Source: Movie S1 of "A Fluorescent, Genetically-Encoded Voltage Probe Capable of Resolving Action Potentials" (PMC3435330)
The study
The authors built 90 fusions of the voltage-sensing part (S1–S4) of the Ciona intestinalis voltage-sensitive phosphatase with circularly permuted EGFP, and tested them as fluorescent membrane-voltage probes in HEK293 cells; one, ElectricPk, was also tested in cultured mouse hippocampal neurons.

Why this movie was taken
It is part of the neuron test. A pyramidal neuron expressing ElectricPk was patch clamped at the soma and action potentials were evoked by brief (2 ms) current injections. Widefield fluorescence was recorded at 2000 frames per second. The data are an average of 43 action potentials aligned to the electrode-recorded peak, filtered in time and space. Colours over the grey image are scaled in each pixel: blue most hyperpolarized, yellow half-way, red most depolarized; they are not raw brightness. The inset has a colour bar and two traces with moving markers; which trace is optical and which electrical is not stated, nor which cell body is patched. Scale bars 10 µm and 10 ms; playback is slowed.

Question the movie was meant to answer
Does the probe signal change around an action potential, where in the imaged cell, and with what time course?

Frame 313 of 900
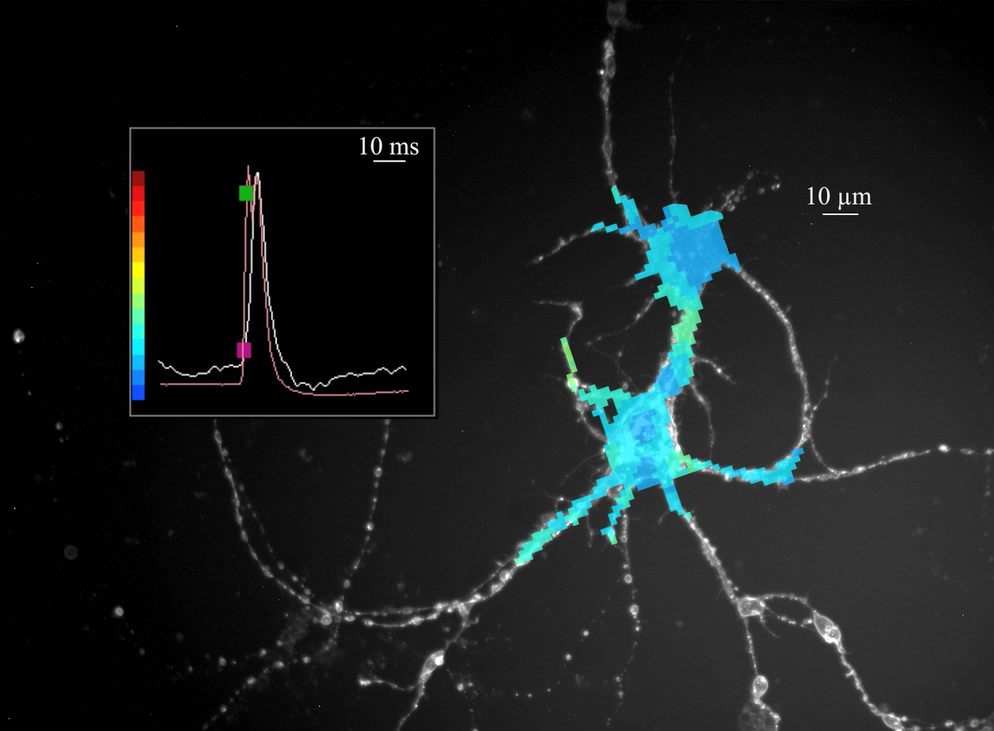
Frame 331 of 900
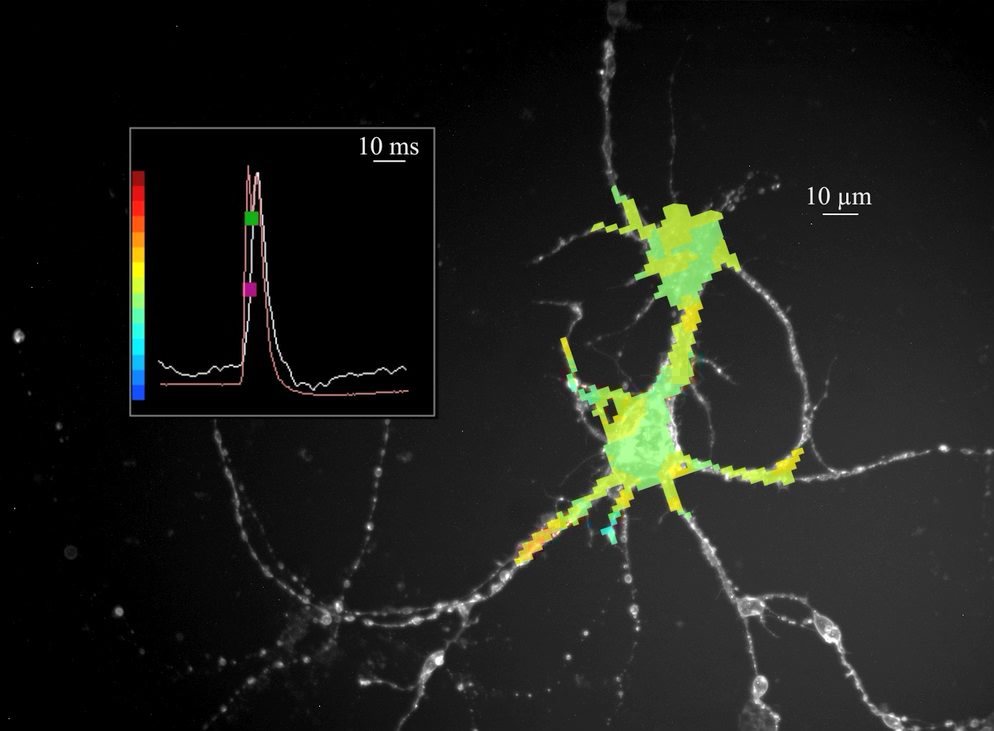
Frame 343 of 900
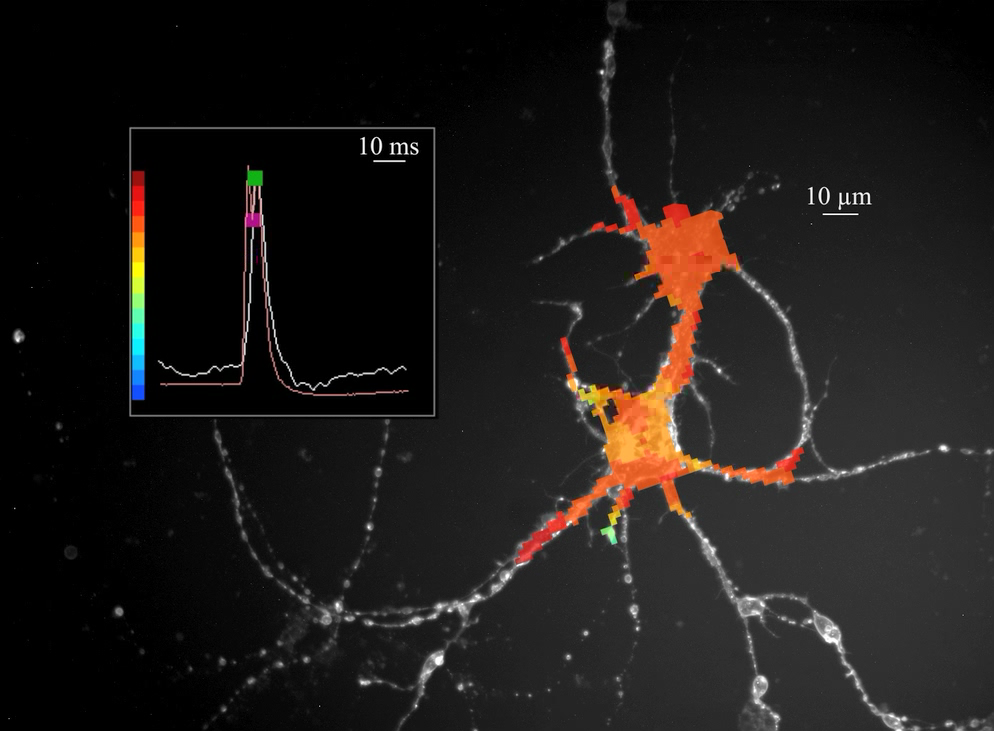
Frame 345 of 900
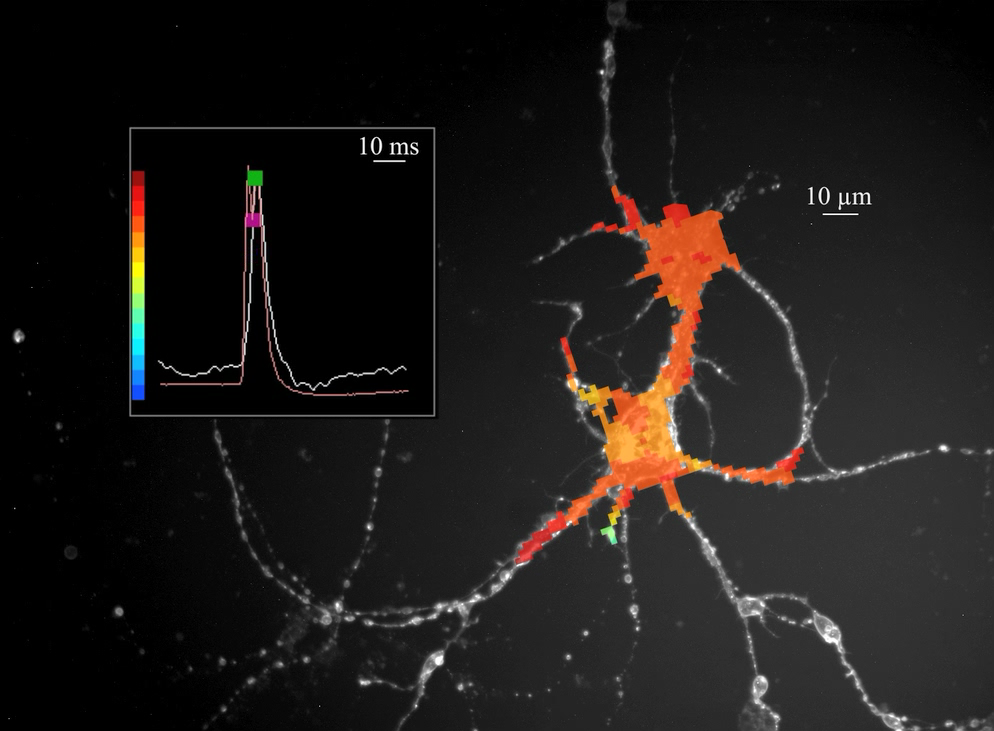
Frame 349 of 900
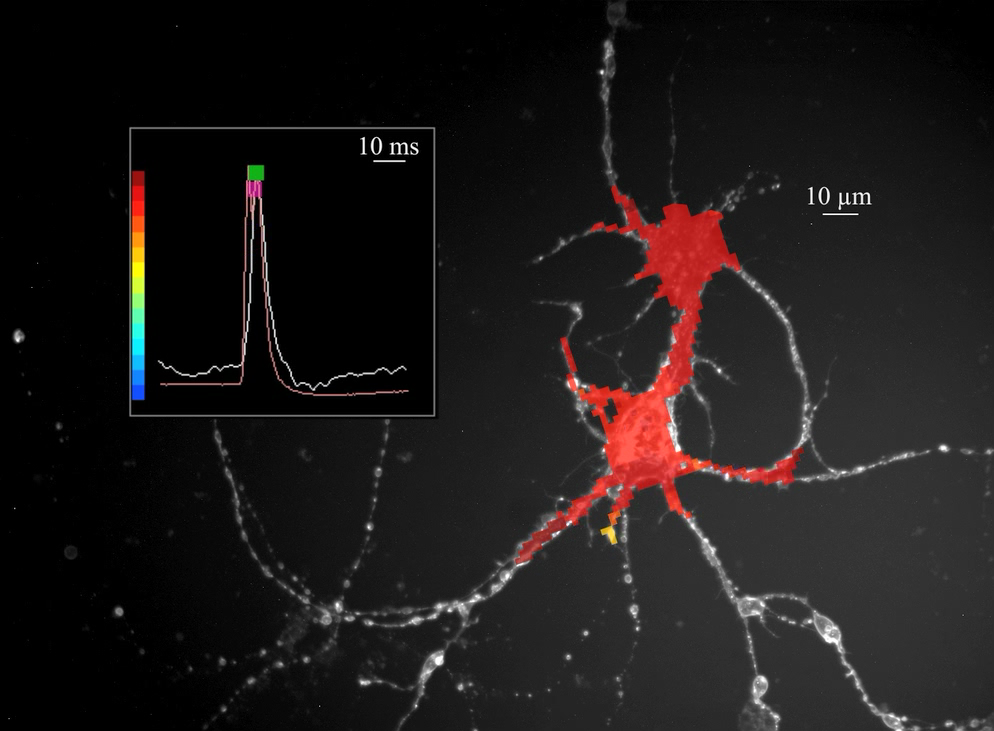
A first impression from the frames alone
Two cell bodies carry the spike signal nearly together although only one is patched. Seen: both somata and the linking process pass half-way around frame 331, peak at frames 349-361 and fall together through frame 410. Established: ordinary chemical transmission adds a delay, and per-pixel scaling can make a faint scattered copy look full-sized. Inference: possible causes are strong gap-junction coupling, cytoplasmic continuity (fused cells, or one cell's thick dendrite running into or under the other soma), or widefield light from one cell. The linking process is about 5 µm wide against the scale bar, which makes direct continuity worth testing. If the second cell really fires, the probe has detected a spike in an unpatched partner.

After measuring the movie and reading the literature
One spike seen in two joined bodies
In the one pair filmed, the average of 43 spikes evoked through one patch electrode appears in a second soma-like body joined by a thick process with no resolvable delay, but whether that body is a separate cell, and what joins it, was not tested.

Limits first: one movie, one pair of bodies, one average of 43 spikes. No dye fill, nuclear stain, paired recording or unscaled fluorescence is available, and the patched body is not marked. Whether two cells are present is untested.

What is seen: a spike evoked at one soma appears in both bodies and in the thick link. Half-rise is 27.85 ms in the lower body and 27.78 ms in link and upper body. Upper minus lower is -0.07 ms (-0.17 to +0.09). Planted delays show that zero lag fits, 0.2 ms is disfavoured and 0.3 ms or more is excluded. The upper average is also no wider than the lower, as it would tend to be if a synapse drove it with jitter. Ordinary chemical transmission is very unlikely.

Amplitude cannot be read from colour, because each pixel is scaled to itself. Noise relative to that scale is similar in the two bodies, 0.58 and 0.62, although the upper is under half as bright. A faint scattered copy should be noisier. Over the full baseline noise does not grow with distance across the upper body, but in the shorter pre-spike window it does, and the link is noisier than both bodies. Stray light or a crossing dendrite is disfavoured, not excluded; Figure 7A does show a bright streak across the upper body.

What joins them is inferred. One electrically continuous unit is the best reading: one neuron with a widened dendrite, or two neurons with open cytoplasm. I first saw no nucleus in the upper body, but a full search found a dark patch of contrast close to the lower one's, so that argument is withdrawn. Coupled pyramidal pairs in the literature are usually slower and have touching somata, but their fastest delay, 0.19 ms, overlaps the limit here. Neurons fused by viral proteins show bridges and synchronized calcium activity; no such protein was added here.

The source paper partly covers this: Figure 7A is the same field, captioned as one neuron, and Methods average over "the entire cell". The movie's optical trace matches all painted pixels together (r = 0.98), so it pools both bodies. The second body is not discussed. Movie and figure scale bars disagree about 1.5-fold.

Verdict: the simultaneity is sound; a spike in an unpatched partner is possible but unproven. Interest is low to modest.

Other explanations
1. Strong electrotonic coupling of two cells (about 15%). For: spikes pass directly in the pyramidal pairs of PMC2859939, and its fastest spikelet peak delay, 0.19 ms, is within what this movie cannot firmly exclude. Against: mean delay there is 0.80 ms, the pairs had somata 0 to 5 µm apart, and recording one was extremely rare; here centres are about 35 to 55 µm apart.
2. Signal from the patched cell only: stray light, a dendrite crossing the second body, or the five passes of 3x3 smoothing (about 20%). For: Fig 7A shows a brighter streak crossing the upper body; zero lag is exactly what it predicts; pre-spike noise rises away from the link. Against: noise is as low as in the twice-brighter lower soma and, over the full baseline, does not rise with distance. Conditional on shot noise and a proportional background image; if shared lamp noise dominates, equal noise means similar dF/F instead.
3. Display or processing artefact (about 4%): per-pixel scaling hides amplitude but would not align noise-only pixels with the spike.
4. Synaptically driven partner (about 3%): needs delay and jitter; neither seen.

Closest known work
Nearest: PMC10246911 (opened in passages), cultured mouse hippocampal neurons fused by viral fusogens, with cytoplasmic bridges; about 90% of fused neurons had synchronized calcium activity. Same: culture type, bridged bodies, joint activity. Differs: fusogen was added, fusion was proven, calcium was imaged. Left as new only if there are two cells here: an apparent shared spike at sub-millisecond resolution without added fusogen.

PMC2859939 (opened in passages): paired recordings of coupled neocortical pyramidal cells. Same: directly shared spikes. Differs: slices, touching somata, measured delay and attenuation.

PMC6546902 (opened in passages): model of such pairs.

PMC3435330 (source, opened): shows the pair as one neuron.

PMC8155642 (search abstract only): voltage imaging of hippocampal networks.

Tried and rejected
- "No nucleus in the upper body": withdrawn after a check.
- "Lag no more than 0.1 ms": loosened to about 0.2 to 0.3 ms after checks.
- "Noise does not rise toward the far side", first based on a check: a check in fact showed a rise in the pre-spike window; the full baseline does not. Both are now reported.
- "Full relative signal far from the lower soma": dropped, because per-pixel scaling forces it.
- Lower pre-spike noise of the upper mean (0.18 against 0.33): absent over the full baseline (0.41 against 0.40).
- Earlier rise at the lower-left dendrite (27.51 ms): not pursued, a small noisy region.
- Anucleate dendritic hubs: one search, nothing relevant.

